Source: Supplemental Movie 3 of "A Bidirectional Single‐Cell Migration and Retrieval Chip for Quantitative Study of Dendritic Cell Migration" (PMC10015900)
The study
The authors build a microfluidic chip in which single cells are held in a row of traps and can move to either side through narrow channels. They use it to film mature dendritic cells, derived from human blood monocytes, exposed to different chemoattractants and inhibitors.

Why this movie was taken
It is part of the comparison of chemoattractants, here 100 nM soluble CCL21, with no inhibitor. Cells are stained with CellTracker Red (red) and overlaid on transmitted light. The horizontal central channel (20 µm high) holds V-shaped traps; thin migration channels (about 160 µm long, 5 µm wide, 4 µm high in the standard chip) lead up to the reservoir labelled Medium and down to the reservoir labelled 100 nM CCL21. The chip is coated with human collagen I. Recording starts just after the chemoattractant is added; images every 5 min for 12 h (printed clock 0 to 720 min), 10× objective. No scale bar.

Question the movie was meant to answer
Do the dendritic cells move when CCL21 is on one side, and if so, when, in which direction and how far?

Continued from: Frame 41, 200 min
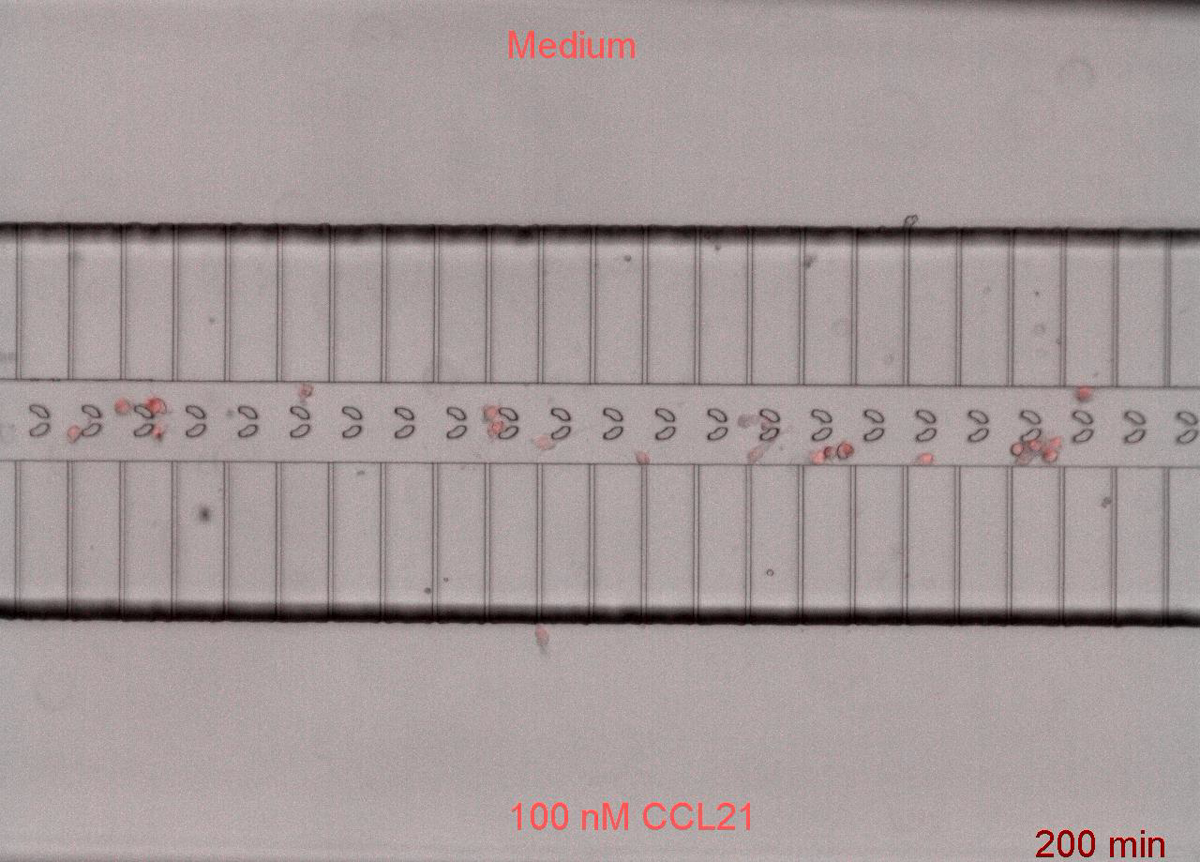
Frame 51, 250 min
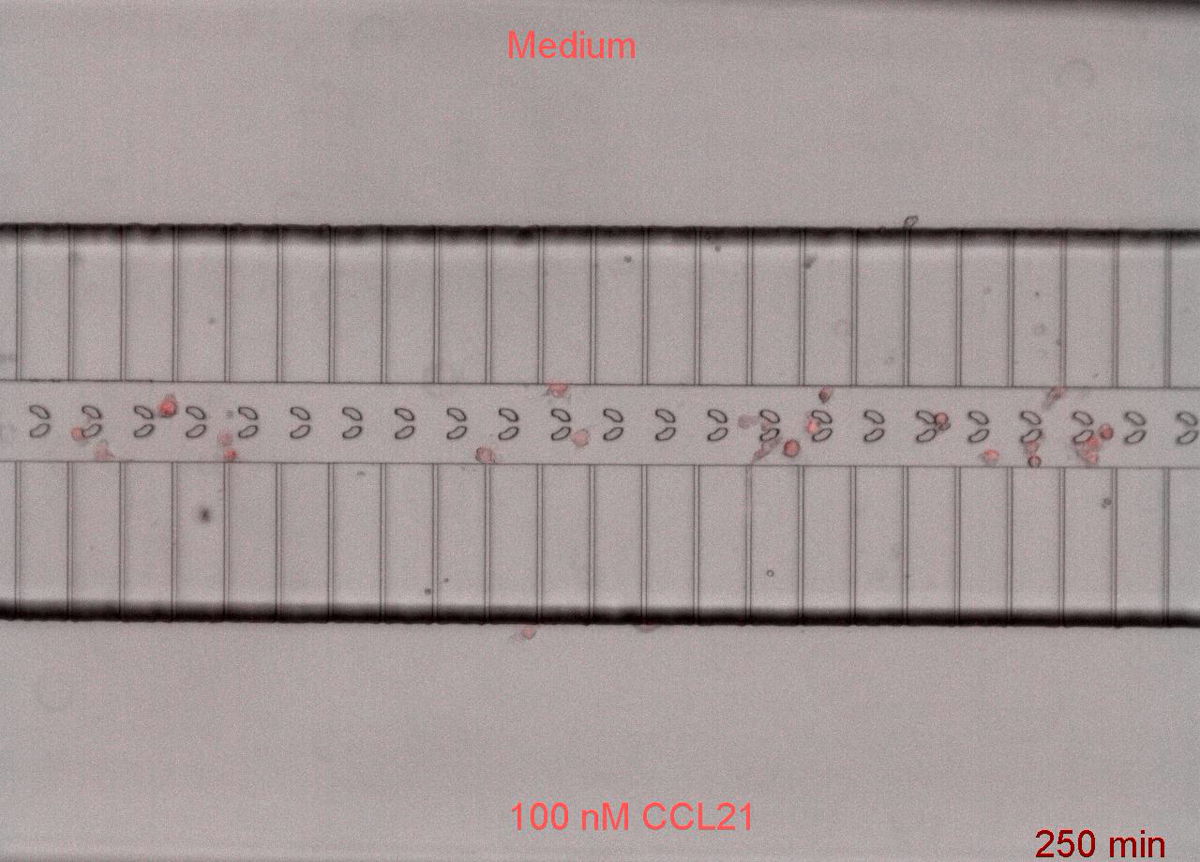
A second dendritic cell has now migrated to CCL21. Its body waits at an entrance through 215 min, starts in at 220–225 min, remains in the first half at 235 min and reaches the far end by 240 min. It covers about 160 µm in roughly 20 min (about 8 µm/min), with a slow start and a last half taken at about 16 µm/min. A very faint process had probably gone ahead, because something begins to protrude at that channel's far exit by about 220 min. As in the first crossing, the front seems to span the channel while the body waits, which supports body entry as the slow step, probably because of the nucleus. A steeper CCL21 gradient sensed by CCR7 may also contribute. Both crossed cells are still near their exits.

The cell stretched between a trap and another CCL21-side entrance shortens its process rather than following it: the process brightens over about 70 µm at 225 min and is down to about 50 µm at 250 min, still in the channel. Its trapped rear may hold the body back.

The remaining cells still search: the clusters loosen, and several cells return to the medium-side wall. None enters a medium channel, so the score of two to none favours CCL21, but numbers are small.

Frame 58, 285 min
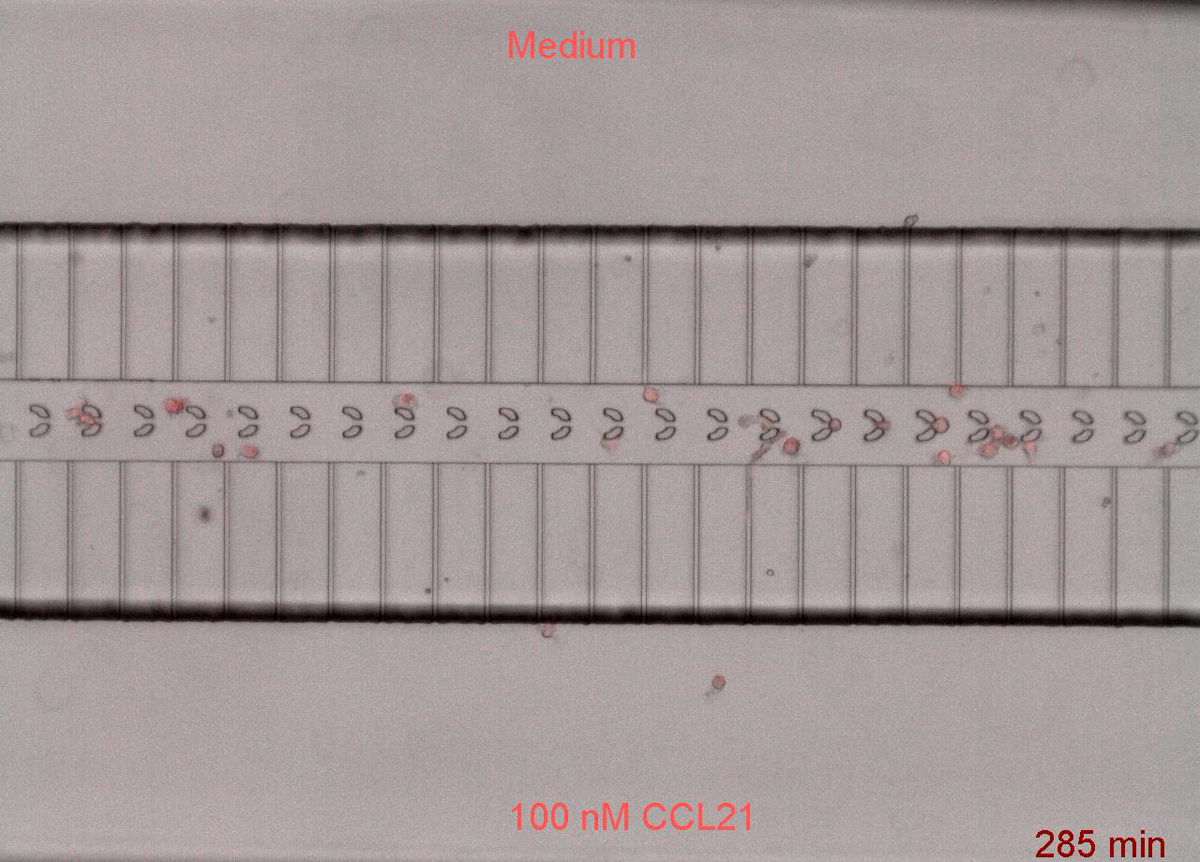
The second dendritic cell to cross keeps migrating after reaching the CCL21 reservoir. It follows the outer wall for about 110 µm between 250 and 270 min, then turns into open reservoir, at roughly 4–6 µm/min, while the first stays near its exit. Chemokinesis, or CCR7-stimulated crawling without steering, could explain the wandering where CCL21 is probably nearly uniform.

A cell now probes the medium side for the first time. It crawls along that wall past one medium channel and, at the next, pushes a thin process up to about 35 µm inside from 275 min, already shorter at 285 min. Fronts can therefore enter either kind of channel, but this one goes in far less than those on the CCL21 side.

In the central channel, the remaining cells still reverse direction. One leaves a CCL21-side entrance and crosses to the medium-side wall by 280 min. A third leaves the wall and settles in a trap, while a shifting group returns toward the CCL21 side. The process stranded in one CCL21-side channel has become beaded, probably degenerating or tearing from its cell.

No new cell passes through on either side, so the score stays two to none. Steering across the centre still looks weak, and entry of the body remains the rare step.

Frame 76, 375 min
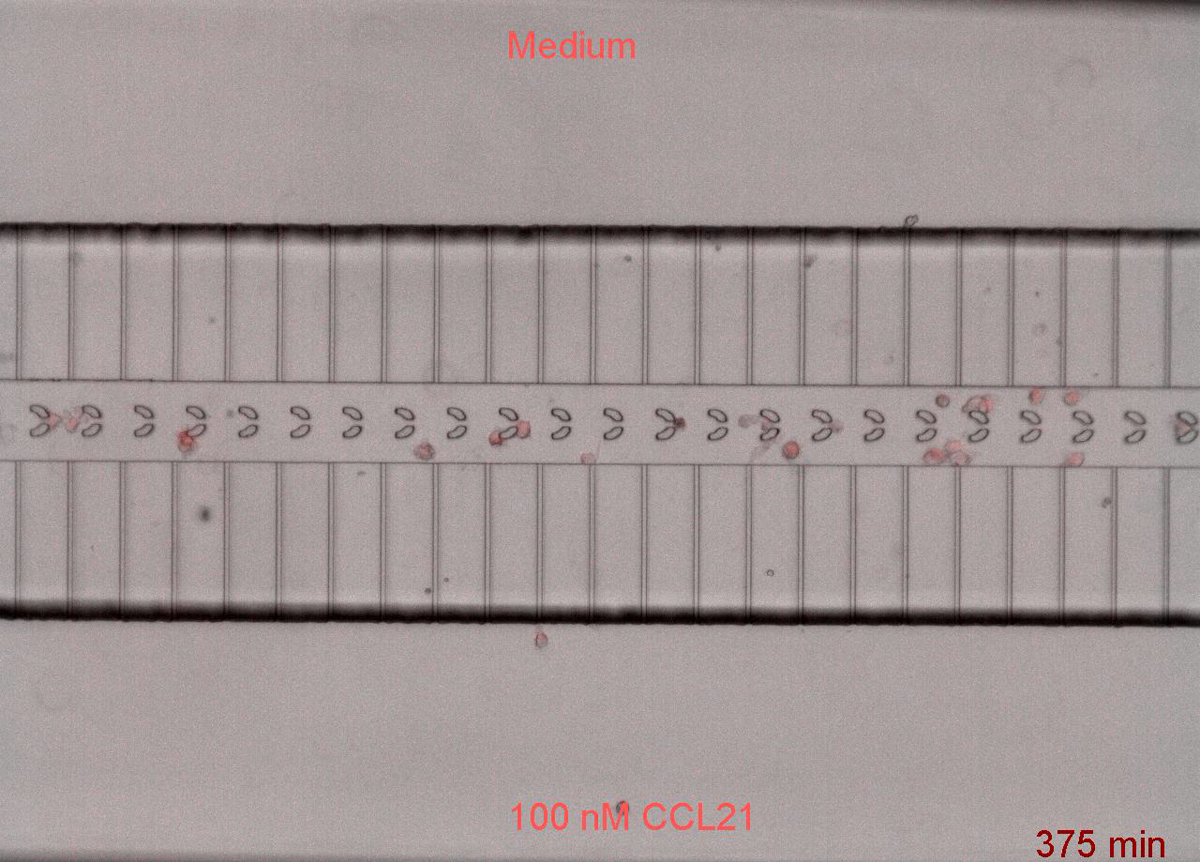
The dendritic cells remain motile at six hours, but no further cell passes through on either side, so the score stays two to none. Motility is clearly not what limits crossing: one cell, apparently the same throughout, follows the CCL21-side wall for about 200 µm between 285 and 330 min, at 4–5 µm/min, and passes several open entrances. It then lingers at one, pushes a process about 70 µm inside by 350–355 min and draws it out by 365 min. At another CCL21-side entrance, a faint cell waits while a very faint process probably reaches that channel's far end by 360–375 min. Extending a front is thus easier than bringing in the body. The beaded strand left in a third channel is gone by 330 min.

Another cell covers about 140 µm on the medium side in the opposite direction from 330 to 360 min. The large cluster gathers by 330 min and has split by 375 min, part going to each wall, so there is still no shared steering in the centre.

The second crossed cell goes about 150 µm deeper into the CCL21 reservoir by 345 min, then nearly stops; the first stays near its exit. Neither returns. The slowing could reflect lost directional cues, firmer adhesion or CCR7 desensitisation, although CCL21 internalises CCR7 only weakly in other work (PMC5145889).

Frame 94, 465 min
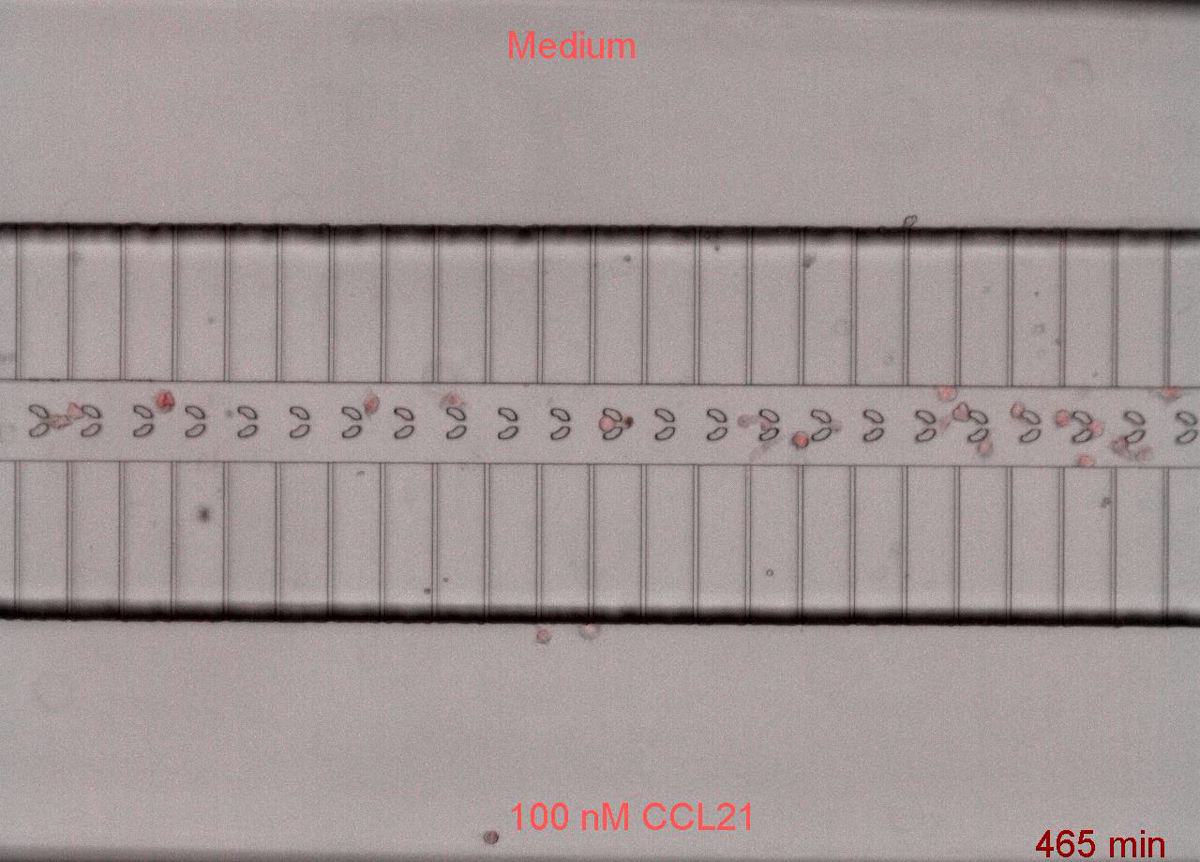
A third dendritic cell has now migrated to CCL21, so the score is three to none. Its body noses into the channel from about 390–395 min, is wholly inside by 410 min, advances steadily and comes out between 445 and 450 min. It spends about 50 min inside, at roughly 3 µm/min, clearly slower than the first two. Its front already protruded at the far exit before the body went in, so the limit here was moving the body, perhaps through nuclear drag or weaker contraction.

Front entry is not commitment. Another cell extends a thread about 80 µm into a CCL21-side channel by 430 min, while a thin rear strand still runs back to a trap. By 440 min the thread has shortened sharply and by 445 min the cell is back beside that trap. The body never entered, so the held rear could pull the front out.

Other cells still mix along both walls in similar numbers, and none enters a medium channel beyond, at most, a brief process under 20 µm at 440 min. The second crossed cell resumes crawling from about 425 min, at about 5 µm/min, so its earlier slowing was only a pause. Directional bias looks stronger, but three crossings to CCL21 would still occur one time in eight by chance.

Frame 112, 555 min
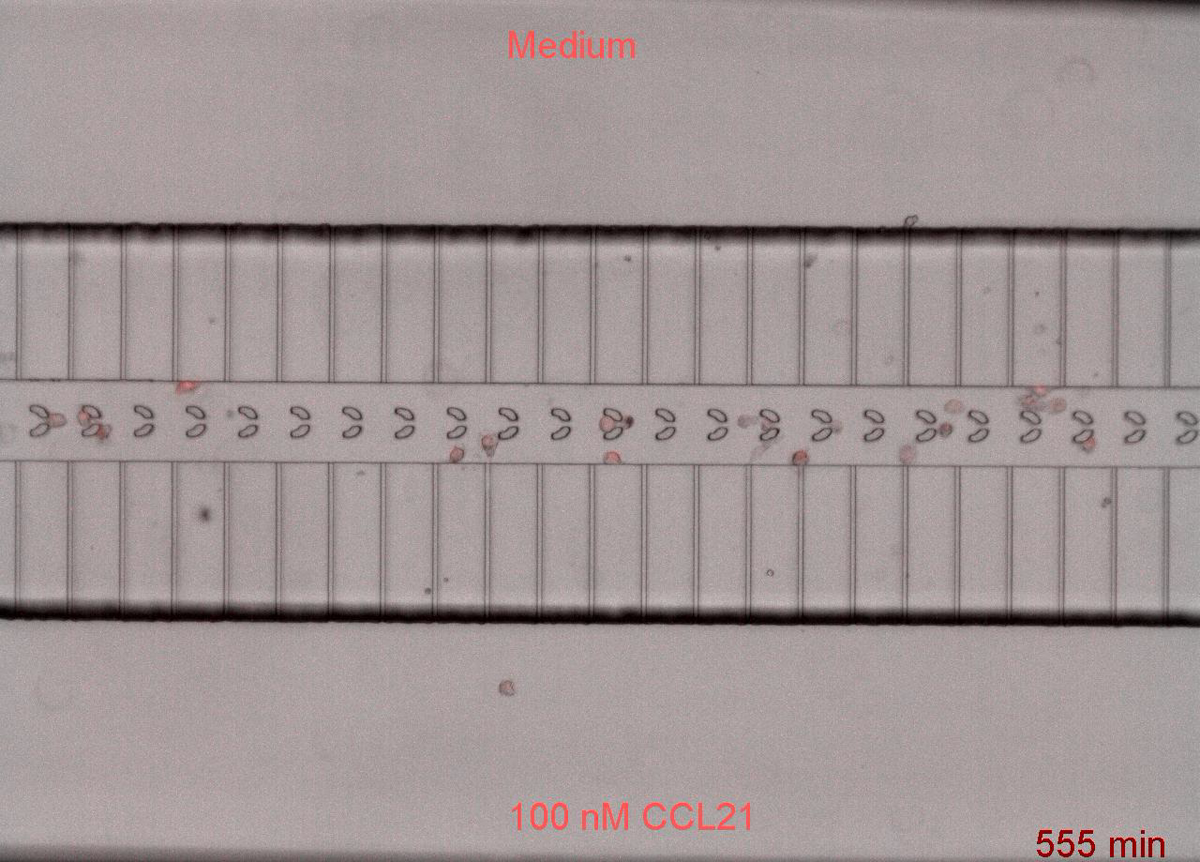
No further dendritic cell crosses to either side, so the score stays three to none, but those already in the CCL21 reservoir disperse. The second to cross continues at roughly 4–6 µm/min until it leaves the view at about 495 min. Of the two that waited near exits, one moves about 65 µm into the reservoir by 510 min, then mostly lingers. The other is last clear at its exit at 510 min. A blurred ring at that spot soon after, drifting into the reservoir from 525 min, suggests it lifted off the floor, which fits weak adhesion, although it may be debris. No channel shows a return, so disappearance does not mean retrieval.

In the centre, more cells now lie along the CCL21-side wall than the medium-side wall, though this balance has reversed before. One stays at or near a CCL21-side entrance from 480 min without entering. Another holds an entrance from about 525 min and threads a process in: it reaches roughly 60 µm by 545–550 min, then begins to draw back, while the body stays outside. Fronts therefore keep sampling the CCL21 channels, where CCR7 may read the steepest gradient, while bringing in the body, probably the nucleus, still limits entry.

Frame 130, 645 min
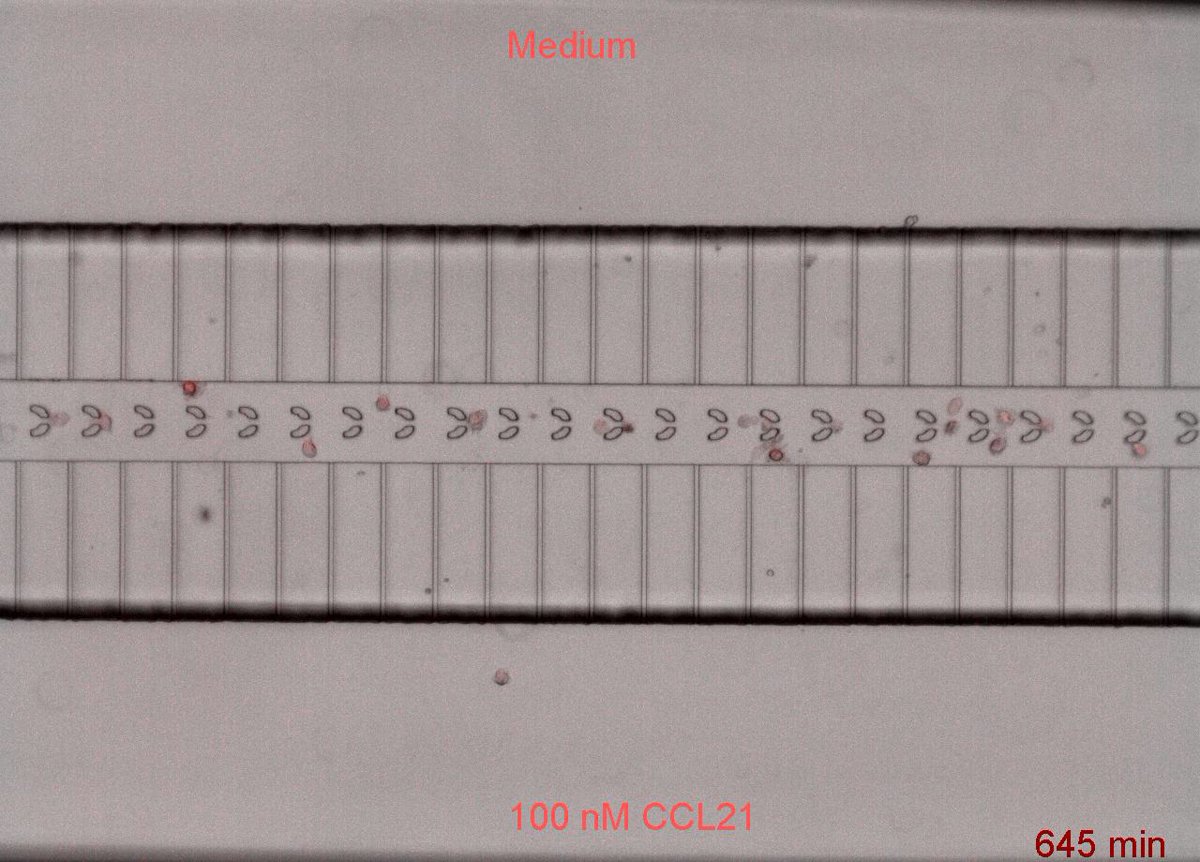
No further dendritic cell crosses, so the score stays three to none. A cell on the CCL21-side wall at 555 min might seem to disappear into a channel, but it crawls on along that wall past further entrances, roughly 100 µm by 565 min and so at about 10 µm/min, then turns back to the centre. Central crawling can thus match the fast channel passages. A rounded, highly refractile body also comes to rest at the CCL21 reservoir's outer wall by 570 min. It is already in open reservoir at 565 min and no thread appears in the channel behind it, so it came from the reservoir. It is probably the cell that lifted off earlier, or debris. It stays until 630 min and then blurs away along the wall, as a loosely held body would.

Contact with an entrance is still not enough. Two CCL21-side channels receive short processes of about 40–50 µm at 560–570 min, both soon withdrawn, and the process that had been drawing back is gone once its cell leaves the entrance at 565 min. Another cell flattens beside a CCL21 entrance from about 570 to 630 min, then rounds up without entering. One stays near a medium entrance throughout without entering. The cluster on the medium-side wall disperses, partly toward CCL21, but mixed paths persist.

Fronts still sample the CCL21 channels, but bodies, probably held by their nuclei, do not follow.

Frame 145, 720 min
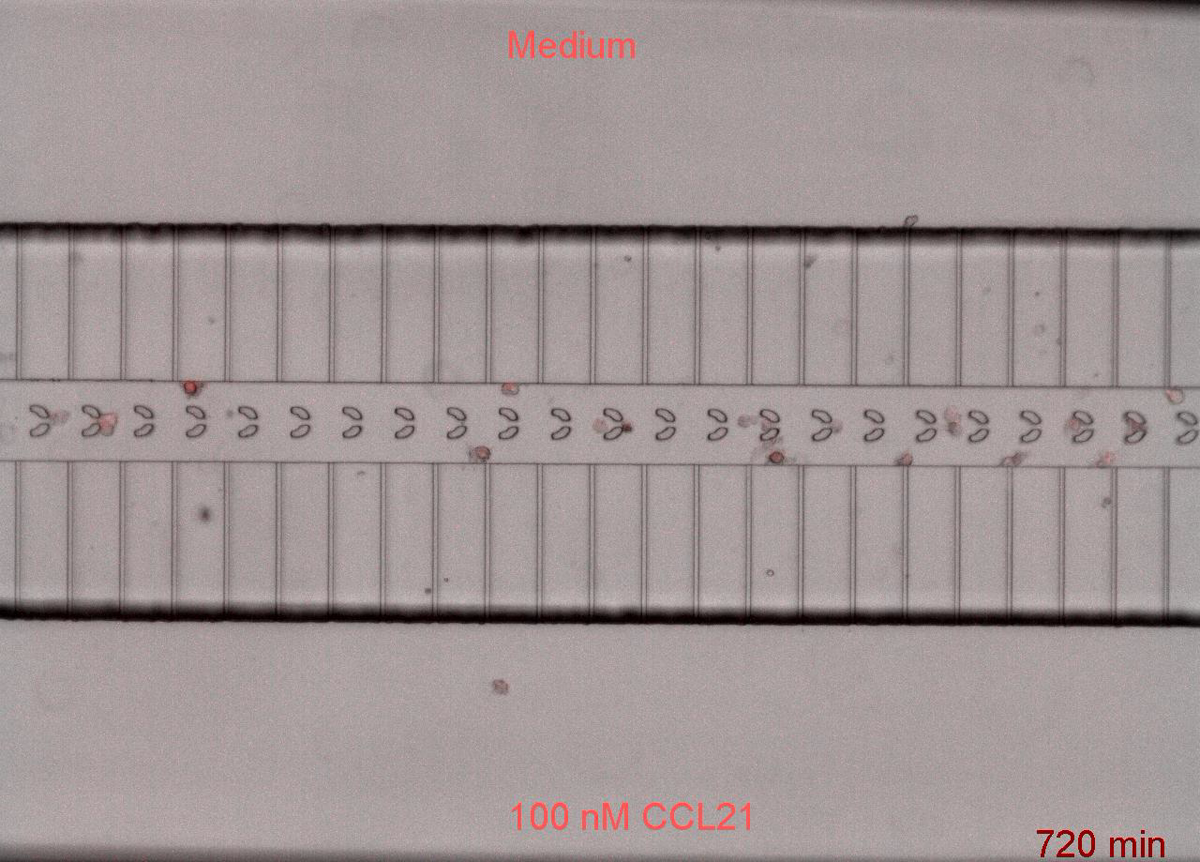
No further dendritic cell crosses in the last 75 min, so the final score is three to CCL21 and none to medium, with no return seen. The cells are still motile at 12 h: one apparently the same throughout wanders about 200 µm along the central channel, first via the medium side, at roughly 4 µm/min, and ends against a trapped cell. Another crosses from the medium-side wall to a CCL21-side entrance by 695 min and remains there. Two touching cells separate after 680 min, and one follows that wall past one open entrance to the next, where it has a short process, about 20 µm, inside at 720 min.

Several other cells finish beside CCL21-side entrances, and one probably probes about 30 µm inside at 665 min. None brings its body in, so body entry, probably limited by the nucleus, still restricts crossing. A pale ring drifts about 130 µm between 660 and 670 min, consistent with a detached cell or debris, while the remaining reservoir cell barely moves.

Three one-sided crossings alone would arise by chance once in eight. Processes add weight: over the movie, bodies or processes entered CCL21 channels deeper than 30 µm at least nine times, and a medium channel once, to about 35 µm. Repeated tries by one cell are not independent, but the asymmetry fits CCR7 sensing inside the channels.

